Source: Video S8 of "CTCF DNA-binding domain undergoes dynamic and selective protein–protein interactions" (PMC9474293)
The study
The authors ask what the CTCF DNA-binding domain (DBD, zinc fingers 3-7) does besides binding DNA, using light-induced clustering in cells, purified proteins and single-molecule imaging, and test cancer-associated arginine mutations.

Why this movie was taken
It tests the purified mutant DBD R377C, a substitution found in endometrioid carcinoma; other movies show the wild-type DBD. There are no cells. In a DNA curtain, many lambda DNA molecules are lined up in a flow cell and stretched by buffer flow. Green is YOYO-1, a dye that stains DNA; no fluorescent label on the protein is described. Imaging is by TIRF microscopy with a 488-nm laser, in 100 ms exposures at 1 s intervals. The protocol is 120 s of buffer wash, then 1 µM protein for 90 s, both at 0.4 mL/min; the moment the protein arrives is not marked in the two frames seen. Single panel; no scale given.

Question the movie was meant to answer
Does the appearance, length or brightness of the DNA molecules change when the R377C protein is washed in, and if so how?

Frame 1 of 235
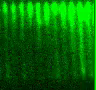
The system is naked DNA waiting for a protein. In a typical curtain, each lambda DNA molecule (48.5 kb) is anchored by one end through biotin and streptavidin to a fluid lipid bilayer; flow drags the molecules to a barrier, lines them up and pulls their free ends downstream. An unconfined DNA chain tends to coil, so its visible length reflects a balance between drag and that entropic recoil. The purified CTCF zinc fingers 3-7 carrying R377C will enter that balance. If they bridge distant DNA segments or cluster on them, the chain should shorten and YOYO-1 signal should concentrate; binding alone might change little. Loss of an arginine could weaken contacts with DNA or between proteins.

By the protocol timing, this is probably the buffer wash, before protein arrives. About eleven evenly spaced DNA positions line up along what is presumably the barrier, with most YOYO-1 signal packed at that end. Fainter tails run downstream, and several reach a similar limit, as equal-length DNA would. One strand is clearly extended and slightly brighter near its free end, where tension is lowest. The dense ends may hold several molecules, or DNA not yet fully stretched. Dense DNA near the barrier therefore cannot yet be credited to R377C.

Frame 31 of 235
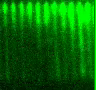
The DNA is holding a steady extension, with flow drag balancing entropic recoil. About 30 s in, the buffer wash is probably still running, and there is no sign of a protein response. Distant ends stay near the same downstream limit and the barrier-end accumulations keep nearly the same lengths. The clearest strand brightens and fades along its length without a lasting trend, probably through thermal motion in the TIRF field and noise.

This stability weakens my earlier idea that the dense ends are DNA still being stretched, because free lambda DNA normally reaches its flow extension within seconds. Tension is highest at the tether, so a single full-length chain should be thinnest there. The excess YOYO-1 signal therefore more likely comes from several molecules, including short ones, perhaps broken fragments, or DNA held against the surface. Light-excited YOYO-1 is known to nick and break DNA, but no break is visible here. This interval gives a baseline for judging R377C.

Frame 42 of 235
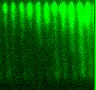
The stretched DNA remains at its flow-extended steady state, with no lasting shortening or compaction about 41 s in, when the buffer wash is probably still running. The free ends stay near the same downstream limit, and the barrier-end accumulations keep their relative sizes. The longest clear strand looks fainter and more diffuse along its middle, but it was distinct only two frames earlier and its far end has not retracted, so this is fluctuation rather than YOYO-1 loss or a break.

Such flicker fits a chain tethered at one end: thermal motion probably swings its slack downstream part sideways and in and out of the thin TIRF layer, blurring it within each 100 ms exposure, while photon noise adds to the variation. A response to R377C would therefore have to outlast this flicker, as a sustained pull-back of the free ends or YOYO-1 signal building up along the strands.

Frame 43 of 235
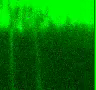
The DNA has most likely lost its flow stretch and is recoiling toward the barrier, which is what a pause in flow does to chains tethered at one end. The eleven separate strands give way to a broad, saturated YOYO-1 band along the barrier, reaching only about a quarter of the old extended length. In other single-tethered curtains, stopping the flow makes the chains recoil because nothing holds their second end [PMC12175710]. Other curtain movies of this study show similar episodes of one to three seconds, with the band spanning the whole row of barrier positions; in one, strands draw back frame by frame. A brief flow stop is probably a routine check that the DNA is held by one end only.

This is not compaction by R377C: the protocol is still in the buffer wash, and nearly every molecule responds together within 1 s. Two strands stay extended on lines that do not match the barrier positions and run past the old limit. They are probably DNA anchored or snagged downstream of the barrier. A stage shift could also bring new strands into view, but explains the recoiled band less well. Where signal saturates, packing cannot be read.

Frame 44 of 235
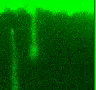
The DNA is recoiling further, as expected while flow stays off or weak. The dense YOYO-1 band shrinks from about a quarter of the old strand length to roughly an eighth in 1 s, so the chains are pulling in toward their tethers under entropy alone. Nearly the whole row responds together, before any protein is due, so R377C is not needed to explain it.

One isolated strand begins at a compact point well downstream of the band, narrow there and broader away from it, as expected for a chain tethered past the barrier whose tension falls toward its free end. It may have slipped over the barrier on its mobile lipid, or be stuck to the surface. A brighter strand leaving the band ends in a broad, bright tip. That tip could resemble protein-driven condensation, but a chain coiling up as its tension drops would look the same. It would have to persist under restored flow to implicate the protein.

The continued shrinkage of the band fits a flow pause better than a single jump to another field, though some stage movement cannot be excluded.

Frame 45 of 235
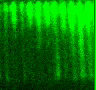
The DNA has been stretched out again within 1 s, so the two disturbed frames were probably a brief flow pause with recoil, and not compaction by R377C. About eleven aligned positions have returned, and free ends again reach the common downstream limit. Such quick, complete re-extension fits bare DNA pulled out by drag; protein links inside the chains would be expected to slow it or leave some ends short. The bright, broad strand end seen 1 s ago did not persist.

The molecules have not all returned to the same places. YOYO-1 signal near the barrier rises by about 30% at the second position and falls by about 5% at the third, while the field as a whole is 10-20% brighter. The lower part of the seventh strand gains about 40%. DNA probably drifted between neighbouring positions while unstretched, because its lipid anchors can slide in the fluid bilayer. A simple stage excursion would have brought back the old pattern. The extension limit can still serve as a baseline, but brightness at each position needs a new one.

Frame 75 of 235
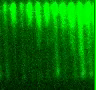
The DNA remains in its flow-stretched state from about 45 to 75 s, still probably within the buffer wash, and shows no compaction attributable to R377C. The redistributed pattern left by the recoil, with more DNA at the second position and less at the third, now persists unchanged, so molecules keep their places on the barrier while drag holds them there. The field dims slightly and recovers in one step at 50 s, the empty background included, so this is an imaging change.

The clearest strand now ends a few percent closer to the barrier, and the dense YOYO-1 accumulations look slightly narrower or shorter at some positions. Both differences are near the size of the flicker: the free end stayed at its old limit until about 60 s, then wavered. If they last, gradual YOYO-1 loss is a plausible cause, since intercalation is known to lengthen DNA and washing or bleaching would dim it. Bridging by the protein should instead pull the ends back much further while concentrating signal along each strand, and neither is seen. The long strands also show no retained break.

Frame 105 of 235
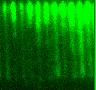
The DNA holds its flow-extended steady state from about 75 to 105 s, which by the protocol is still buffer wash, so no response to R377C is expected yet and none appears. The full-length strands keep their free ends at essentially the same limit. The few-percent shortening of the clearest strand has not progressed, so it was probably flicker, and my suggestion of shortening through YOYO-1 loss loses support.

Some DNA stops well short of that limit. One strand repeatedly fades out roughly halfway downstream, and a faint end comes and goes below another dense accumulation. This fits the idea that shorter molecules share the barrier positions with full-length DNA, although a dim chain swinging out of the TIRF layer could look similar.

Drag and entropic recoil therefore still balance before the expected protein switch. A sustained retraction of many free ends after it would stand out against this flicker.

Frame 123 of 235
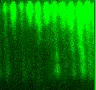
The DNA remains flow-stretched through to about 122 s, when the protocol has just switched from buffer to R377C. Full-length strands still end within about 2% of their old limit, and the shorter ones stop about where they did.

Only in the newest view do most strands brighten together, by roughly 5-10%, while the empty area beyond the free ends does not, so the change is in the DNA or its position and not in the illumination. The clearest strand has YOYO-1 signal concentrated just short of its free end, which sits very slightly closer to the barrier. A brief pressure change from valve switching is the likeliest cause: a moment of weaker flow would let chains slacken and put more DNA into each stretch of strand. Two other curtain movies of this study brighten for one frame at the same protocol moment, including one in which the DNA never compacts. A small focus change is also possible.

First bridging by the zinc fingers is unlikely, because tubing volume should delay the protein; in a similar protocol at this flow rate it took about 30 s to arrive [PMC10195810]. R377C binding without shortening would be invisible here, because only DNA is stained.

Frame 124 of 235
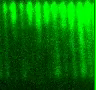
The DNA has returned to its ordinary flow-stretched state within 1 s, so the joint brightening seen just before was not the start of lasting compaction by R377C. The clearest strand has lost the YOYO-1 concentration along its downstream half, and its free end is back at the usual limit. The neighbouring long strand is dimmer again along its length, and the barrier-end accumulations separate once more.

This supports a brief flow disturbance at the valve switch. Protein crosslinks that form and all dissolve within a second, on many molecules at once, are unlikely, while tethered chains do slacken and re-extend that fast when drag dips. If so, the brightening probably marks the switch from buffer to protein, although not the moment the protein reaches the DNA.

About 123 s in, R377C has probably barely entered the tubing, so this says nothing yet about whether the mutant can compact DNA.

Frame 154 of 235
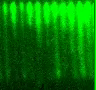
The DNA stays flow-stretched from about 123 to 153 s, so no compaction has appeared although the protocol switched to R377C roughly half a minute ago. Free ends of the full-length strands stay at the same downstream limit, and the clearest one still carries its strongest YOYO-1 signal there, as expected for slack DNA near a free end. Barrier-end accumulations keep their lengths. Some strands look sharper now, and a faint shorter one is visible again to about halfway, but such signals have come and gone throughout.

At 0.4 mL/min, about 0.2 mL has been delivered since the nominal switch, so protein may have reached the DNA unless the tubing volume is large. If it has, bridging is not strong enough to beat flow drag. R377C might bind poorly, since arginines in zinc fingers often contact the DNA backbone, or bind without linking segments. Unlabelled protein cannot separate these possibilities from late arrival.

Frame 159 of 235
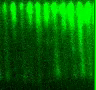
The DNA keeps its flow extension from about 153 to 158 s, so R377C, nominally flowing for almost 40 s, has still not compacted it visibly. Full-length strands keep their free ends at the old downstream limit, and the clearest one stays brightest there without drawing back.

At about 157 s the whole field dims in a single step: the empty area beyond the free ends loses about a fifth of its signal, and the strands lose about 15% or less. Background without DNA could not be dimmed by dye leaving the chains, so this is a change in illumination or camera setting. It also explains why several strands and barrier-end accumulations now look narrower and better separated, since less of each is saturated. The narrowing therefore says nothing about chain motion, YOYO-1 loss or displacement by bound protein.

Bridging should shorten the strands and concentrate their signal, which is not seen. Late arrival, weak binding, and binding without bridging all remain possible.

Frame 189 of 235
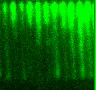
The DNA keeps its full flow extension from about 158 to 188 s, so drag still outweighs any pull from R377C almost 70 s after the nominal switch. Full-length strands, including the clearest one, still end at the old downstream limit, and the barrier-end accumulations keep roughly their lengths.

The strands are not quite unchanged, however. After holding steady until about 180 s, YOYO-1 signal rises gradually along their whole length, by roughly 5-8% at most positions. Unlike the one-second brightening at the valve switch, this rise lasts for several seconds. It could be the first effect of arriving protein, for example chains held closer to the surface or moving less, but the background rises similarly, so a slow focus or illumination drift is equally possible. No free end retracts, so it is not evidence of bridging.

About 0.45 mL has nominally been delivered since the switch, but the volume between valve and DNA is unknown. The lack of shortening so far therefore cannot separate late arrival from weak binding or binding without bridging. Loss of this arginine could plausibly weaken binding: in other work, changing it to histidine reduced binding to a CTCF site, and modelling predicts lost contacts with the DNA backbone [PMC8629902].

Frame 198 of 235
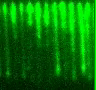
The DNA is probably starting to compact from its free ends, as expected if R377C reached it late, about 75 s after the nominal switch. From about 194 s several ends draw back together: the clearest strand has lost roughly 5% of its length and the bright long strand nearly 10%, while YOYO-1 signal concentrates into compact tips. Tension is lowest there, so bridging or clustering by zinc fingers would win against drag at that end first. HP1α, another DNA-compacting protein, also first concentrates curtain DNA at its free end [PMC7932698].

The gradual brightening continued until just before the ends moved, so it may have been an early effect of the same protein. The strands now narrow and sharpen along their length, and the barrier-end accumulations begin to separate, so the chains are probably fluctuating less sideways or lying closer to the surface. Slower flow would also shorten DNA, but it should loosen all strands and let them wander more; here they tighten, and a few faint ends remain at the old limit.

Only a few seconds support this, so the retraction must continue.

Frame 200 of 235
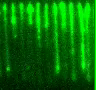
The DNA is still compacting from its free ends, which strengthens the case that R377C has arrived and is drawing slack segments together. Over these 2 s the outermost thin strand shortens most, by roughly 7%, and its YOYO-1 signal gathers into a compact spot at the tip. The bright long strand and the clearest strand retreat by a further 3-5%. The tip spot probably grows as zinc fingers bridge or cluster neighbouring segments, first where drag-generated tension is lowest.

The response is uneven: two faint long strands still reach the old limit, and most barrier-end accumulations keep their length. That argues against slower flow, which should shorten all the DNA, and fits chains that begin condensing at different times.

Several strands and accumulations also become narrower, probably because the chains swing less, although dimming from YOYO-1 loss could contribute. So the mutant probably retains some DNA-compacting activity, but how much is still unclear.

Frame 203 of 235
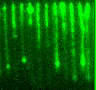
R377C, presumably now at the DNA, is still condensing it from the free ends, and the condensed tips appear to be growing by reeling in neighbouring chain. The clearest example is at the third barrier position, where a faint spot gathers near the old downstream limit, then brightens and moves upstream by roughly a sixth of the chain's length in about 2 s. Travel against the flow argues against a drifting fragment. It also suggests that a full-length chain was there all along, too dim or mobile to see, so I was too ready to read faint ends as short molecules.

The clearest strand and the bright long strand shorten by several percent more as their tips swell, as expected if zinc fingers bridge incoming segments. Two faint strands keep their length, so onset still varies between molecules.

DNA near the barrier is reorganising too. At the fourth position the accumulation splits into a compact ball close to the barrier and a smaller cluster just downstream, joined by a thin thread. The tenth and eleventh strands lean together into a V, so DNA-DNA links probably also form between neighbouring molecules. Elsewhere the accumulations thin into narrow strands. The mutant thus probably retains bridging activity.

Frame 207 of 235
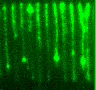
The DNA is still condensing, but now unevenly: one molecule keeps reeling in chain while others have paused. The clearest strand shortens by nearly another tenth, mostly in the first 2-3 s, as its YOYO-1-rich tip swells, which fits R377C bridging incoming segments. The condensed tips of the outermost strand and at the third barrier position hold still, and the bright long strand's tip tightens without moving far upstream. Exhausted slack, too little bound protein or contact with the surface could stall them.

Not every cluster is stable. At the fourth position the smaller cluster downstream of the compact ball disappears within 1 s, leaving a faint thread that reaches slightly further along the flow, while the ball itself barely changes. The links in that cluster probably let go and drag pulled the DNA out, although a break that released part of it is also possible.

On the ninth strand, a diffuse patch midway tightens into a spot while a faint thread still reaches the old limit. That could be the condensing end of a shorter molecule on the same line, or a local cluster inside one chain, which should then pull in the free end. The extended neighbours still argue against a general loss of flow.

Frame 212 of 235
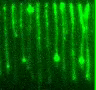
Condensation has mostly stalled: R377C-dependent bridging, if that is the cause, is now rounding up the existing tips rather than shortening the DNA much further. The tips of the clearest strand, the outermost strand and the third position hold their places. The clearest strand's tip absorbs the tapered DNA just upstream and becomes rounder. The bright long strand's tip also becomes more compact, while creeping only about 2% upstream and drifting slightly sideways, which argues against firm surface sticking there.

YOYO-1 signal near the barrier falls by about 6-13% at every position in these 5 s. Over the earlier minutes the signal barely faded within any one illumination setting, so ordinary bleaching is too slow to explain it. Protein binding may be displacing the dye or dimming it, but the protein is unlabelled, so this is a guess.

On the ninth strand the midway spot spreads back into a diffuse stretch after about 208 s while the free end stays put. My reading of it as the condensing end of a shorter molecule therefore loses support; a weak, reversible cluster or a fluctuating loop is likelier. The last strand gathers YOYO-1 signal near its free end without clear retraction. Protein supply nominally ends near 210 s, but delayed arrival means it may still be passing the DNA.

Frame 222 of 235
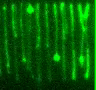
The DNA shows no further clear end-to-end shortening over these 10 s: the condensed tips largely hold their places while some still-extended strands tighten sideways. The clearest strand's tip becomes rounder without reeling in much more chain. The third strand's tip dims and the first strand's spot loosens toward its tail, possibly from weakening contacts or YOYO-1 loss.

Signal near the barrier falls by a further 3-16% across the curtain while the positions stay thin and in place. The strands do not narrow much further, so reduced motion alone cannot account for it, and continuing dye loss or dimming is likely.

On the ninth and last strands, the downstream halves narrow into straight, bright stretches with increasingly sharp upstream edges, while their ends barely move. The zinc fingers may be joining segments side by side there, but DNA adhering to the surface within the TIRF layer would look similar and could hold the ends in place. My idea that the last strand was starting to condense late gains little support without retraction. At the tenth and eleventh positions the V near the barrier grows sharper, as if the two molecules are held together at its point.

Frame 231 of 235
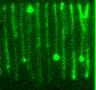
The DNA is holding its partly condensed state, and R377C-dependent bridging, if that is the cause, is now only tidying the existing tips. The clearest strand's tip loses its tapered upstream shoulder and becomes nearly round, and the bright long strand's tip loses much of its downstream tail. Both move upstream by only about 1-2%. Bridging probably gathers the last loose segments; why it reels in no more of the thin, taut tether is not clear from the movie. The third strand's tip persists, so my suggestion that its contacts were weakening loses support.

YOYO-1 signal falls along the bright downstream halves of the ninth and last strands, and by about 7-20% near the barrier at every position, without matching retraction. The compact tip on the clearest strand and the ball at the fourth position hold their signal much better. Dye loss or dimming on the open DNA is therefore likelier than further packing, and tightly packed DNA may shed dye less easily.

Several full-length strands remain extended, so compaction is incomplete; whether the mutation limits it requires a matched wild-type comparison.

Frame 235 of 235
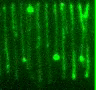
The DNA has settled into a stable, partly condensed state, with no further net shortening over these last 4 s. The rounded tips on the clearest strand, the bright long strand and the third strand stay put, each joined to the barrier by a thin, straight thread, so flow is probably still on and the links inside the tips hold. Drag is a poor explanation for the stop, because a compact tip should feel less drag than the extended chain it replaces, which would favour further reeling. Limited bound protein, slow bridging or contact with the surface could stop it.

Across the movie, the stained DNA answered late and incompletely: several chains lost about 15-25% of their length and concentrated YOYO-1 at their free ends, others stayed near the old limit, and the open strands dimmed after the response began. R377C, if that is the protein in this channel, thus probably still compacts DNA by bridging or clustering segments. Another curtain movie of the study, taken with the same kind of valve switch, keeps its DNA fully extended and undimmed to the end. Dye, light and flow alone therefore probably do not cause this, although that movie's protein is not labelled. Whether the mutant compacts less well than wild type needs a matched run.

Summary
Lambda DNA tethered at a barrier extends as flow drag opposes its entropic recoil; linking segments should tip that balance toward shortening. From 0 to about 193 s the DNA stayed extended, apart from one recoil toward the barrier at 42-43 s. That was probably a brief flow pause; the strands re-extended within 1 s, with DNA redistributed between positions. A one-second brightening at 122 s fits a flow disturbance as the valve switched to protein, and uniform dimming at 157 s was an imaging change. Signal then rose slowly from about 180 s. From about 194 s, several molecules shortened from their low-tension ends, gathering YOYO-1-stained DNA into tips. The third, seventh and tenth positions lost about a fifth to a quarter of their length and the first about 15%, mostly by 207 s; the tips then rounded and held until 234 s. Other chains narrowed without shortening. Total YOYO-1 signal fell by about 30% after the response began, mostly from open DNA, having faded very little before. R377C bridging or clustering DNA is the likeliest cause of the shortening, with dye displacement or dimming a probable side effect.

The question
Partly answered. About 70 s after the valve switch, several DNA molecules shorten, and their YOYO-1 signal concentrates into compact tips; others keep their length but become narrower, some with brighter downstream stretches, and open DNA dims. Frame 154 shows the extended state, frames 198-207 the shortening, and frame 235 the incomplete end state. Another curtain movie of the study shows the same brief brightening at its switch but no shortening or dimming by about 209 s, which makes dye, light or flow alone unlikely causes. R377C therefore probably retains some compacting activity. Three limits remain. The protein is unlabelled and its arrival unmarked. Surface adhesion could contribute. The identity of this movie rests on file order: a wider curtain movie of the study shows the flow pause, imaging steps and onset of compaction at the same times, and its small brightness fluctuations match frame by frame. The two probably come from one run, so that movie cannot serve as an independent wild-type comparison, and this one cannot say whether the mutation weakens compaction.

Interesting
1. The tenth and eleventh DNA positions lean together from about 200 s and stay joined in a V near the barrier. R377C may link separate molecules as well as segments of one. Confidence is moderate: many neighbouring strands join in the same way during compaction in the wider curtain movie, and none do in the curtain that stays extended, though surface sticking or entanglement could look similar. Stopping flow, then washing with high salt or protease, would test whether a protein link holds them.

2. Three tips stop at similar distances from the barrier, and the bright stretches on the ninth and last strands begin not far from there. A tension threshold or lambda sequence composition could set this point. Confidence is low with so few molecules. Varying flow, and tethering lambda by its other end, would separate these.

3. A compact ball forms close to the barrier at the fourth position by frame 203 and persists, while a smaller cluster just downstream of it vanishes within 1 s at frame 207. Links may thus hold in a large cluster but give way in a small one; a break in the DNA could also remove it. The ball may be short or broken DNA condensing under low drag, or several molecules clustering together. Confidence is moderate that it is condensed DNA and low on its origin. End-labelled DNA of known length, with a buffer-only control, would test this.

